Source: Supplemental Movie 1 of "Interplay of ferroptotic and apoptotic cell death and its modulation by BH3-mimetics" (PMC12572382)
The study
The authors treat cultured cell lines with drugs that inhibit GPX4, the enzyme that detoxifies phospholipid hydroperoxides, and examine how the cells respond, using imaging, biochemistry and inhibitors of different cell death pathways.

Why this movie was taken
It is part of the morphological study of single cells under GPX4 inhibition. HT1080 S cells, one of two strains of this human line used in the paper, were given 2.25 µM RSL3, a covalent GPX4 inhibitor; no other drug is mentioned for this movie. Single panel: transmitted-light image in grey with propidium iodide (PI) overlaid in red. PI is in the medium and marks cells whose plasma membrane has lost integrity. Widefield microscope, 20x objective, one image every 10 min, stated total 24 h (the file has 141 frames, which would span about 23.3 h). No clock or scale bar is visible in the frames seen; the exact delay between drug addition and the first frame is not given.

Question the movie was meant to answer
What changes in shape do individual cells go through after RSL3 is added, how much do cells differ from one another, and when does each cell become PI-positive, if it does?

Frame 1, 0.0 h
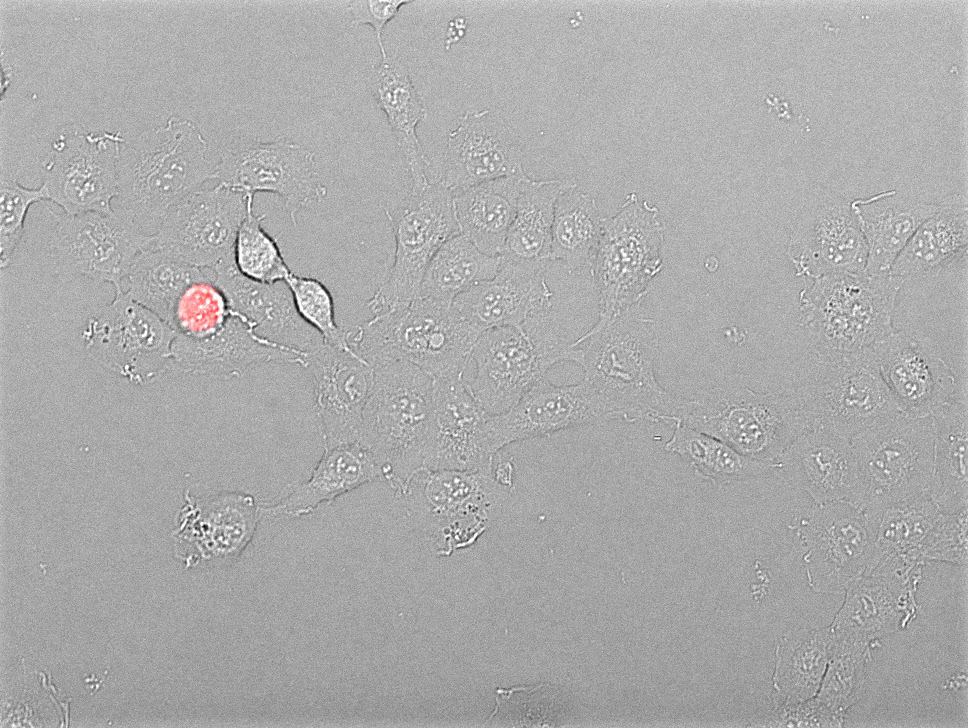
HT1080 cells are human fibrosarcoma cells that crawl and divide as flat, adherent cells, and their survival depends on keeping membrane lipids reduced. Iron and oxygen continually drive peroxidation of polyunsaturated phospholipids. GPX4 normally uses glutathione to turn the resulting hydroperoxides into harmless alcohols before they can propagate the chain reaction. RSL3 blocks GPX4, so the movie asks how long each cell's remaining defences hold, what happens to its shape as they fail, and when its plasma membrane finally admits PI.

Nearly all the cells are still intact and adherent: they exclude PI, lie thinly spread in loose islands, and show clear nuclei with prominent nucleoli. Several extend ruffles from their free edges, so their actin machinery is working; the vesicles behind some ruffles are probably macropinosomes, since oncogenic Ras, which this line carries, drives ruffling and macropinocytosis in other cells (PMC8191585). Two neighbouring cells are contracted into thick, refractile spindles, which could mean early stress, migration or recent division.

One cell has already lost membrane integrity: it is rounded and PI-positive, tethered by a beaded process, probably a retraction fibre left as it detached from its spread shape. Because it died before filming began, it may be an early responder to RSL3 or an unrelated background death.

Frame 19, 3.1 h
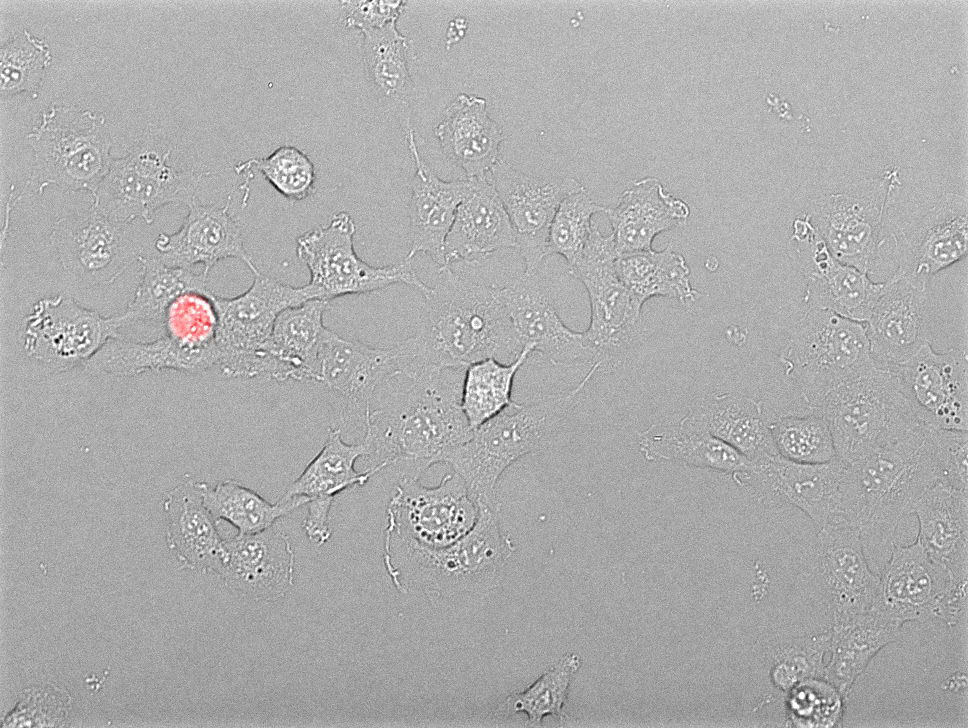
Over these three hours the population still behaves like a growing culture. No further cell has admitted PI, so any peroxidation started by RSL3 has not yet overcome membrane integrity or visibly stopped the cell cycle. One cell at the edge of the lower left island rounds up, splits into two daughters within about half an hour, and both respread; at least two others, near the right of the central island and in the right-hand group, also divide. The two refractile spindles from the first frame flatten into ordinary spread cells, so they were probably recently divided daughters rather than stressed cells.

Vesicles behind the ruffles of a cell in the lower central island enlarge and gather around its nucleus, as maturing macropinosomes would. Two cells stand apart: one in the upper left has stayed rounded and PI-negative for about two hours without dividing, and another at the lower right has rounded and filled with vacuoles. They may be early responders, but neither is committed to death on this evidence.

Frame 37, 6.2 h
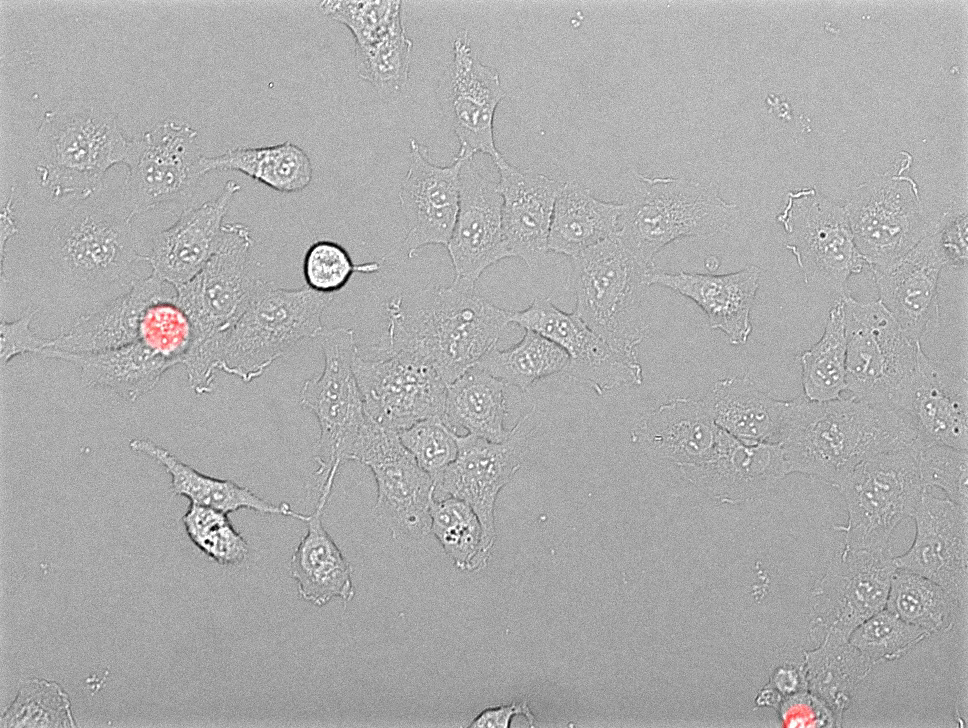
The first clear loss of membrane integrity during filming comes in the vacuolated cell at the lower right, which begins to take up PI at about 4.6 h, about two hours after it rounded. In this cell, shape failed well before the barrier. Lipid peroxidation after GPX4 loss is a plausible cause, though PI cannot identify it.

Most other cells still exclude PI and cycle. The vesicle-laden cell of the lower central island rounds by 3.9 h and splits by 4.3 h, one daughter keeping most of the large vesicles. A refractile neighbour and a cell in the lower-right group also divide. The rounded upper-left cell flattens into a teardrop, so its rounding was reversible, although recovery of shape does not show that it has escaped injury.

A cell between the left and central islands has contracted from spread to spherical since 5.1 h, probably entering mitosis. In the lower-left group, a vesicle-rich cell shrinks and becomes refractile while PI-negative; its fate is open, since neither vesicles nor rounding alone predicts death here.

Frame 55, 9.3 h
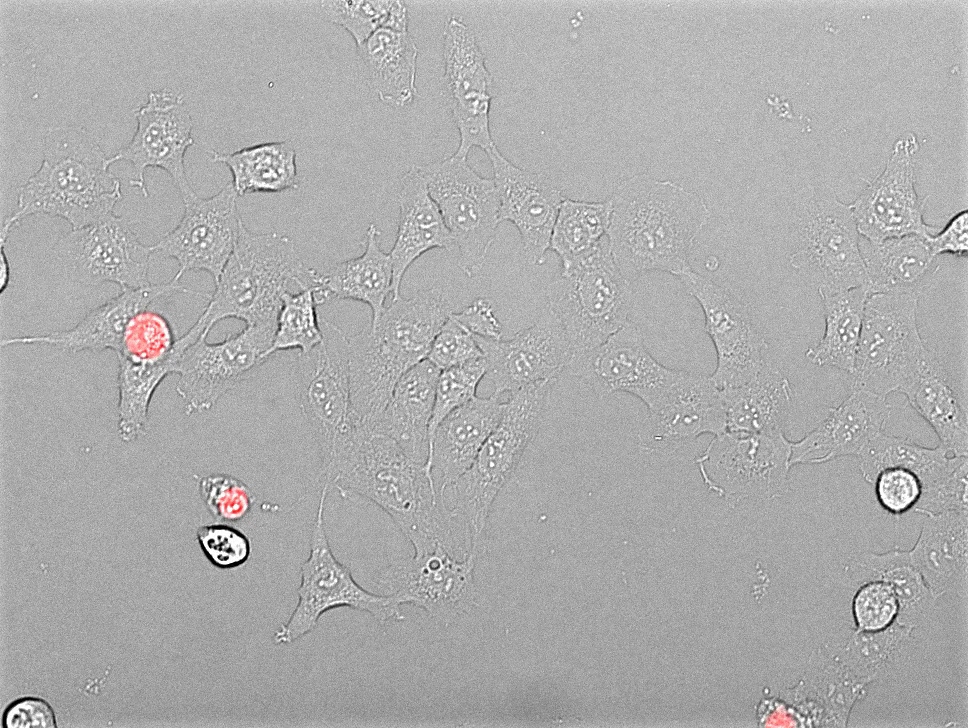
A second cell now dies on camera, and its course suggests osmotic failure. The spindle-shaped cell of the lower-left group is spread at 6.2 h and by 6.7 h has pulled into a refractile body trailing beaded retraction fibres. By 7.7 h it swells, and by 8.2 h it is pale and vacuolated, as expected when incoming water dilutes the cytoplasm. PI labels its nucleus by 8.4 h, about two hours after it began to contract, and the cell body then collapses. In other ferroptotic cells, ion fluxes and swelling come before membrane rupture (PMC10987646, PMC8167089), which probably explains why swelling precedes PI here. Its vesicle-rich neighbour contracted earlier yet stays compact, refractile and PI-negative, so contraction and swelling are separable steps.

Elsewhere the cycle continues: the sphere between the islands shows a metaphase-like plate, splits by 7.7 h and respreads, confirming mitosis, and a central-island cell and a right-hand cell also divide by 7.5 h. The upper-left teardrop cell rounds again and reflattens undivided. Two newly rounded cells in the lower-right group and one in the lower-left corner remain unresolved.

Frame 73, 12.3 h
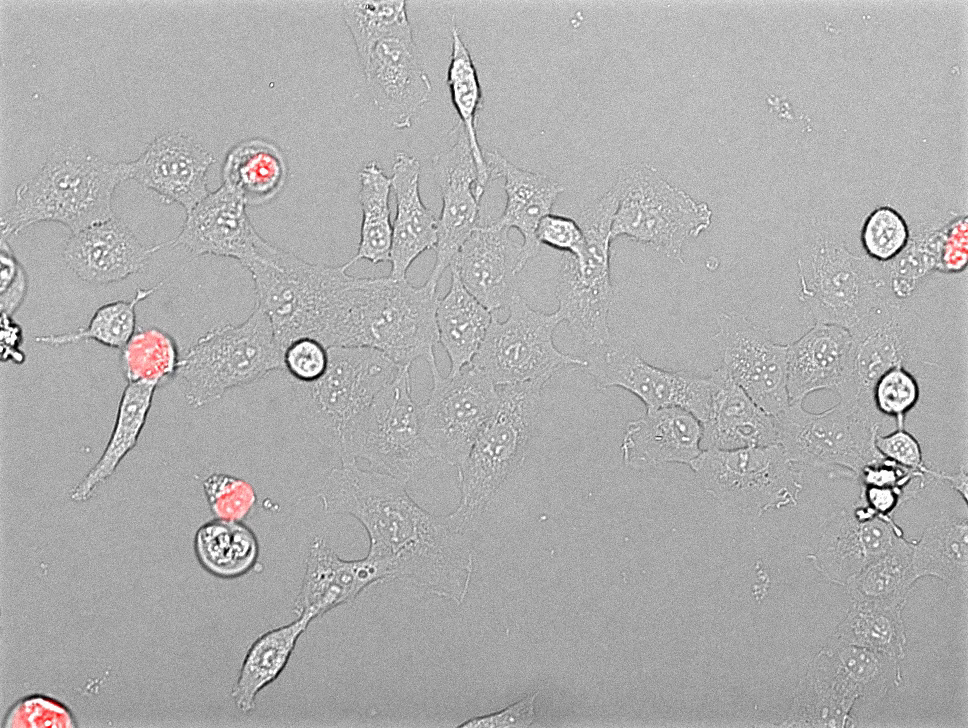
Death is now spreading, with PI entering at three more sites. The upper-left cell that had repeatedly rounded and flattened rounds for the last time by 9.6 h and swells into a pale sphere, but PI reaches its nucleus only at about 11.8 h, so its earlier contractions may have been the first signs of failure. At the right edge a cell divides at 10.3 h; both daughters swell and by 11.1 h share one pale, granular outline, which admits PI at 11.8 h, so they probably failed to separate or fused. The lower-left corner cell is PI-positive by 10.5 h. The vesicle-rich lower-left cell, compact for hours, now swells while still excluding PI, so the delay between contraction and swelling varies widely.

A second form of collapse is violent blebbing. One of the daughters born at 7.7 h blebs from 9.6 h, then smooths into a small refractile sphere by 10.8 h, while its sister stays spread. In the lower-right group, a metaphase cell divides by 10.3 h and its two small daughters bleb by 11.1 h without PI. This resembles apoptosis, but blebs that can be withdrawn argue against committed fragmentation, and morphology alone cannot establish the pathway.

Division still succeeds elsewhere: the other rounded cell there splits by 10.6 h and its daughters respread.

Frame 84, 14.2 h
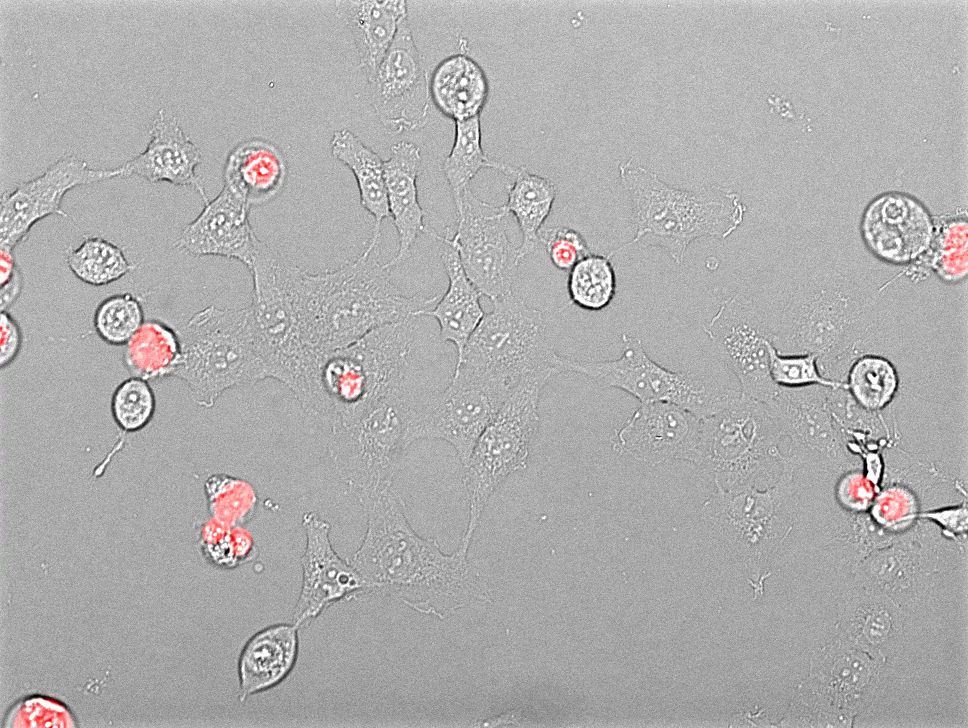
Loss of membrane integrity is accelerating, and most of the failing cells follow the osmotic course. The vesicle-rich lower-left cell admits PI at about 12.5 h and collapses. The small refractile sphere at the central island's edge, which blebbed earlier, swells from 12.5 h and grows granular, then is PI-positive and shrunken by 13.9 h; a cell on that island's right side does much the same. Two cells at the left edge label at about 13.0 and 14.2 h, the first swollen and the second after blebbing and smoothing.

Violent blebbing again proves reversible. A right-hand cell blebs by 12.5 h, yet retracts its blebs and draws out into a PI-negative spindle by 13.9 h. In the lower-right cluster, blebbing cells smooth into compact spheres, and two are swollen and PI-positive by 14.2 h. Blebbing probably reflects actomyosin contraction of a cortex detaching from a weakened membrane.

Division is now faltering: the upper-right sphere splits by 13.4 h, but its daughters swell and by 14.2 h appear as one large body with two nucleus-like structures, suggesting failed cytokinesis or refusion, as in the earlier right-edge pair.

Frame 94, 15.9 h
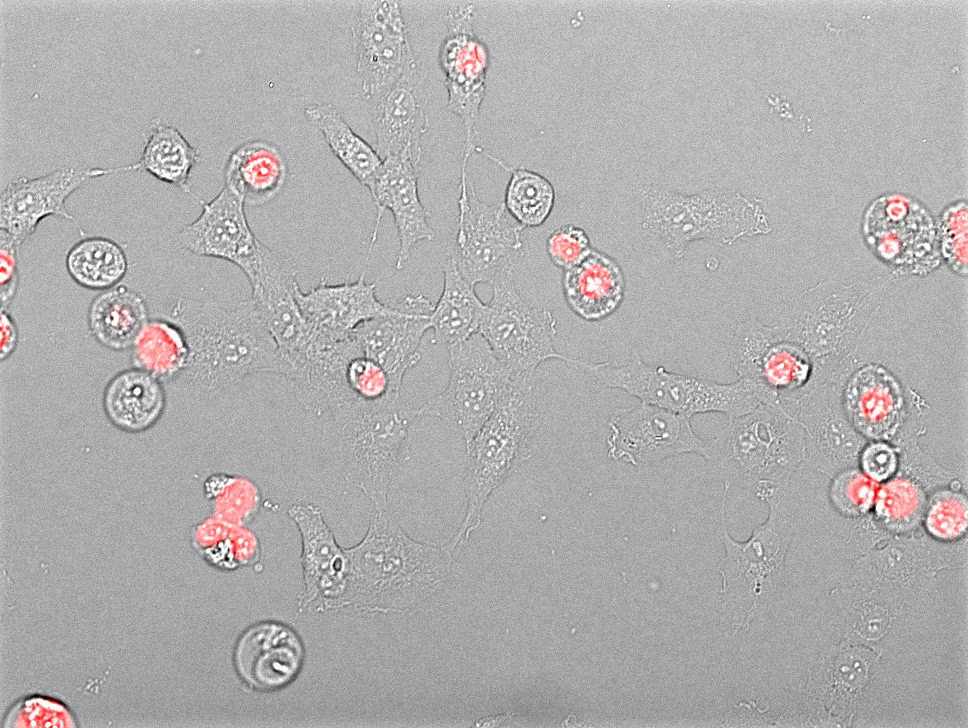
Seven more cells lose membrane integrity in under two hours, most after swelling. Beside the lower-right cluster, a rounded cell enlarges until 15.1 h and becomes paler as PI enters by 15.4 h. The sphere at the central island's edge swells similarly and is PI-positive by 15.9 h. Ion and water entry probably loads these membranes before they open; in ferroptotic macrophages the final rupture also needs the membrane protein NINJ1 (PMC10987646).

Both refractile spindles on the right round up, then admit PI by 14.9 and 15.6 h. Both had earlier withdrawn violent blebs, so recovery of shape was only a reprieve. The large binucleate body's two nuclei start to label about 20 minutes apart, at 14.7 and 15.1 h, the second filling slowly until about 15.8 h. A single outline favours a shared cytoplasm, whereas the stagger favours two apposed daughters, so this stays open.

More failures are building: the lower-left teardrop cell detaches and swells until its nucleus, with one rod-like nucleolus, stands out as a clear rounded body apart from clumped cytoplasm, and a central cell rounds up, both still PI-negative. Yet spread cells touching dead ones keep ruffling, so contact with a dying neighbour does not immediately kill. No division is evident in this interval.

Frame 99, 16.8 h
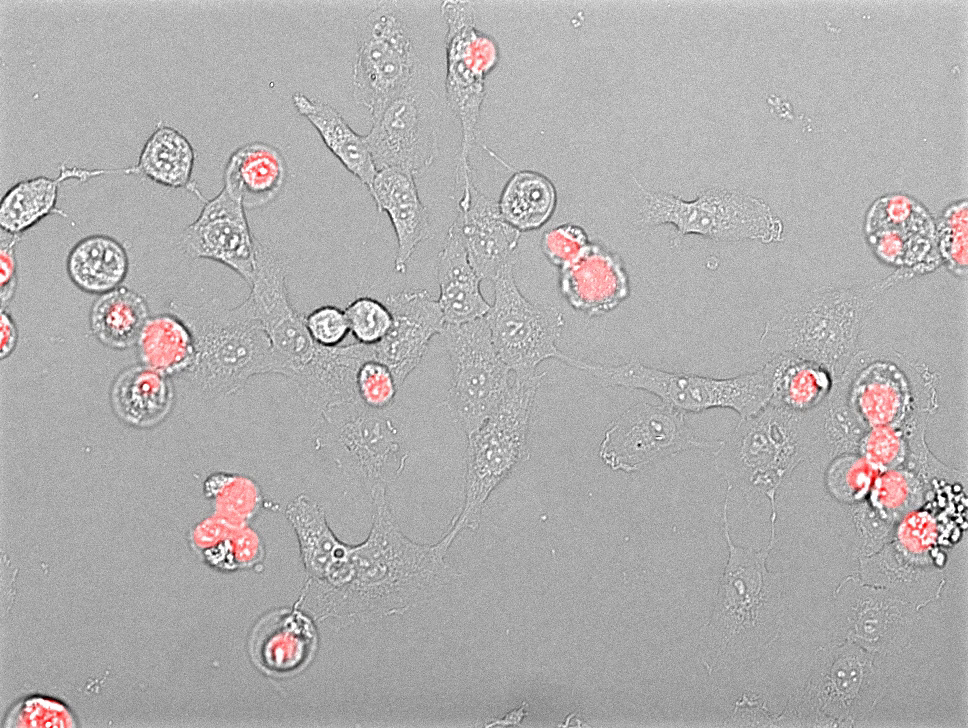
Three more cells lose their barrier, yet the cell cycle has not stopped. A spread cell at the left edge of the central island contracts into a refractile lens by 16.1 h, carries a narrow metaphase-like plate at 16.3–16.5 h, and by 16.8 h is two apposed PI-negative spheres, each with a bar of condensed chromatin. This cell has therefore built a spindle and separated its chromosomes some 16 h into the recording, with dead neighbours close by.

The deaths differ in their lead-up. The swollen lower-left cell, with its conspicuous clear nucleus, retains PI exclusion until about 16.6 h, well after detaching; PI then fills that nucleus while the ballooned envelope stays in place. The swollen left-hand sphere labels at about the same time. The small refractile sphere in the lower-right cluster admits PI by 16.1 h with little swelling beforehand, so compact cells can also rupture.

At the upper left, a spread cell contracts into a refractile oval without PI. A mass of PI-negative blebs appears at the lower-right edge between the last two frames, either a neighbour blebbing violently or a dying cell drifting in. Several swollen cells still exclude PI.

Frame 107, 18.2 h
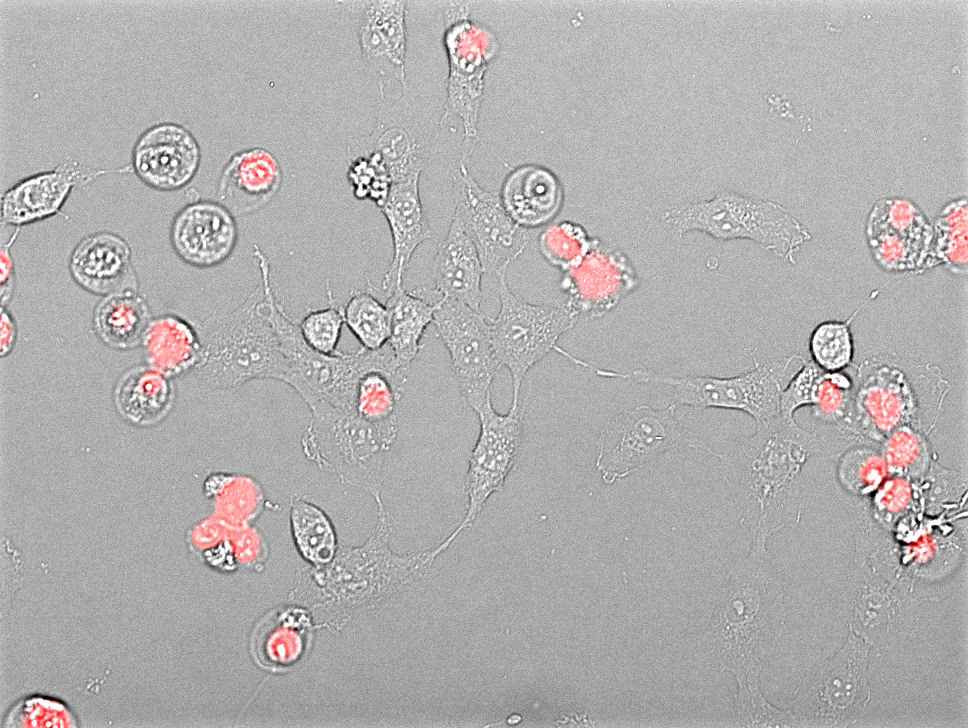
More cells move into the contraction and swelling stages, yet I see no new cell admit PI, so losing shape and losing the barrier remain separate steps. At the upper left, a spread cell detaches and becomes a sphere by about 17.5 h. Its refractile neighbour swells and pales alongside it. Nucleolus-like bodies in both fit osmotic swelling better than mitotic rounding. The older sphere beside the central island enlarges too, its clear nucleus and single nucleolus now set apart from clumped cytoplasm, and it also still excludes PI.

Contraction itself is fast: a thin spread cell above the lower-right cluster pulls into a refractile teardrop between 17.0 and 17.3 h, leaving a beaded retraction fibre. Failing adhesions under actomyosin tension would explain this, though mitotic entry remains possible. The upper-centre spindle shortens by 18.0 h and blebs violently by 18.2 h, while a lower-left cell condenses into an oval.

The paired daughters in the central island draw apart with a thin bridge between them, and both begin to respread by 18.2 h.

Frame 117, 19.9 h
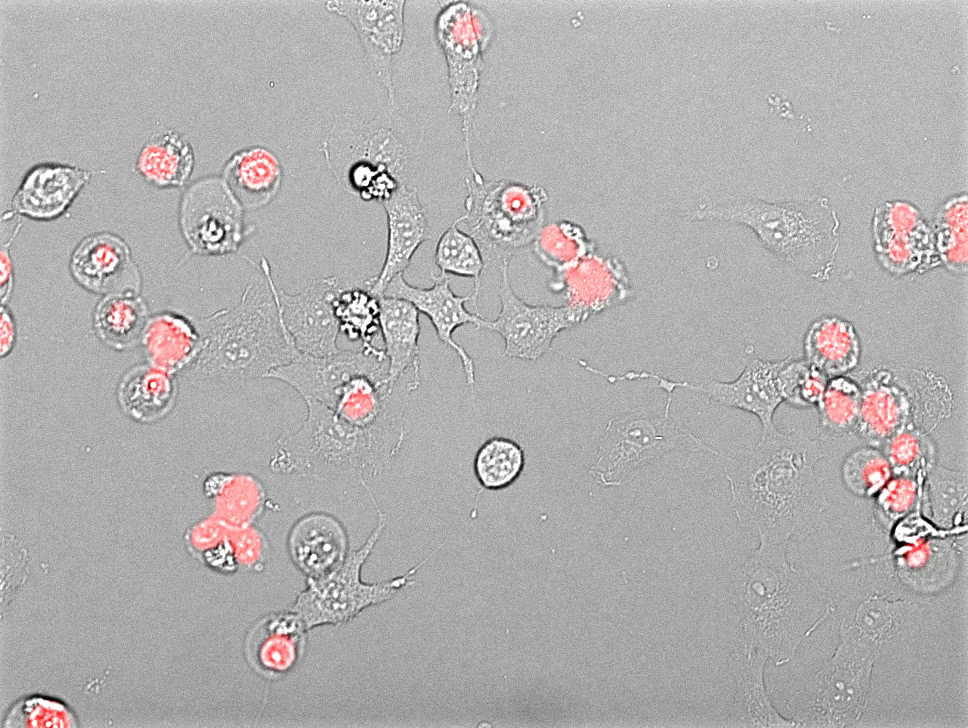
The cells that had already changed shape are now losing their barrier, and five admit PI. The upper-left sphere labels by 18.7 h and shrinks. Another sphere at the left labels faintly by 19.0 h, and at about 19.5 h PI enters the prominent nucleus of the long-swollen sphere beside the central island as its body flattens. The teardrop above the lower-right cluster shows the whole sequence: it swells from 18.5 to 19.5 h, then is PI-positive and smaller by 19.9 h, so its contraction was not mitotic entry. Its neighbour rounds, swells and labels on nearly the same schedule, either by coincidence or through local spread of damage. Collapse after rupture suggests that water and solutes escape once the membrane opens.

Division gives no lasting protection: one daughter of the 16.8 h central-island division respreads, then blebs violently from 19.4 h without PI, while its sister flattens and stays spread, so inheriting the same membrane does not fix the timing. The upper-centre cell has blebbed for over 1.5 h without PI, while the lower-left oval and the remaining upper-left sphere swell, the latter into one huge pale bulge. A spread cell below the central island contracts between 18.2 and 18.5 h and stays refractile; mitosis remains possible.

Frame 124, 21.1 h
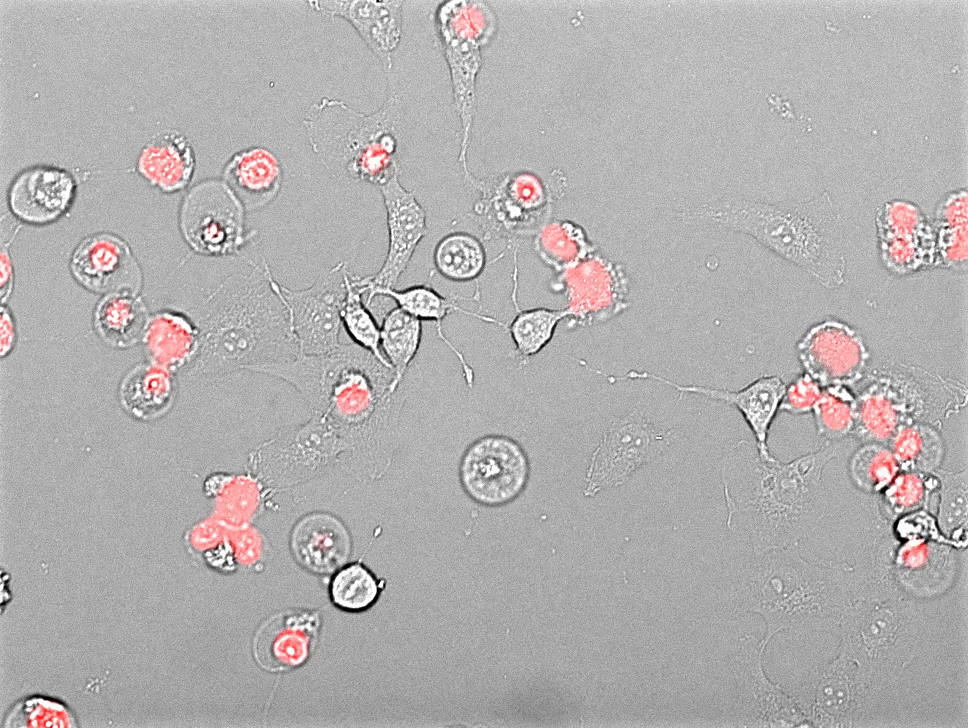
Contraction now sweeps through the last central cells, as if their remaining defences are failing together. The stellate cell and its right-hand neighbour draw in their bodies to become refractile, leaving thin processes, while another neighbour rounds into a sphere with visible nucleoli. All still exclude PI. Shared lipid damage or loss of mutual anchorage could explain the clustering, but so could similar exposure time.

The isolated sphere below them enlarges and pales steadily without PI, its granular contents gathering centrally, so mitosis, which I left open, is now unlikely; water entry fits better.

Blebbing again has two outcomes. The central-island cell retracts its blebs and becomes a PI-negative spindle by 20.6 h, whereas the upper-centre cell, blebbing since 18.2 h, pales at 20.9 h and admits PI by 21.1 h. Faint PI also appears in the huge upper-left bulge and the swollen lower-left sphere. Beside the latter, a spread cell contracts within about 40 minutes into a refractile sphere, either failing or entering mitosis. A few thin, spread cells still persist.

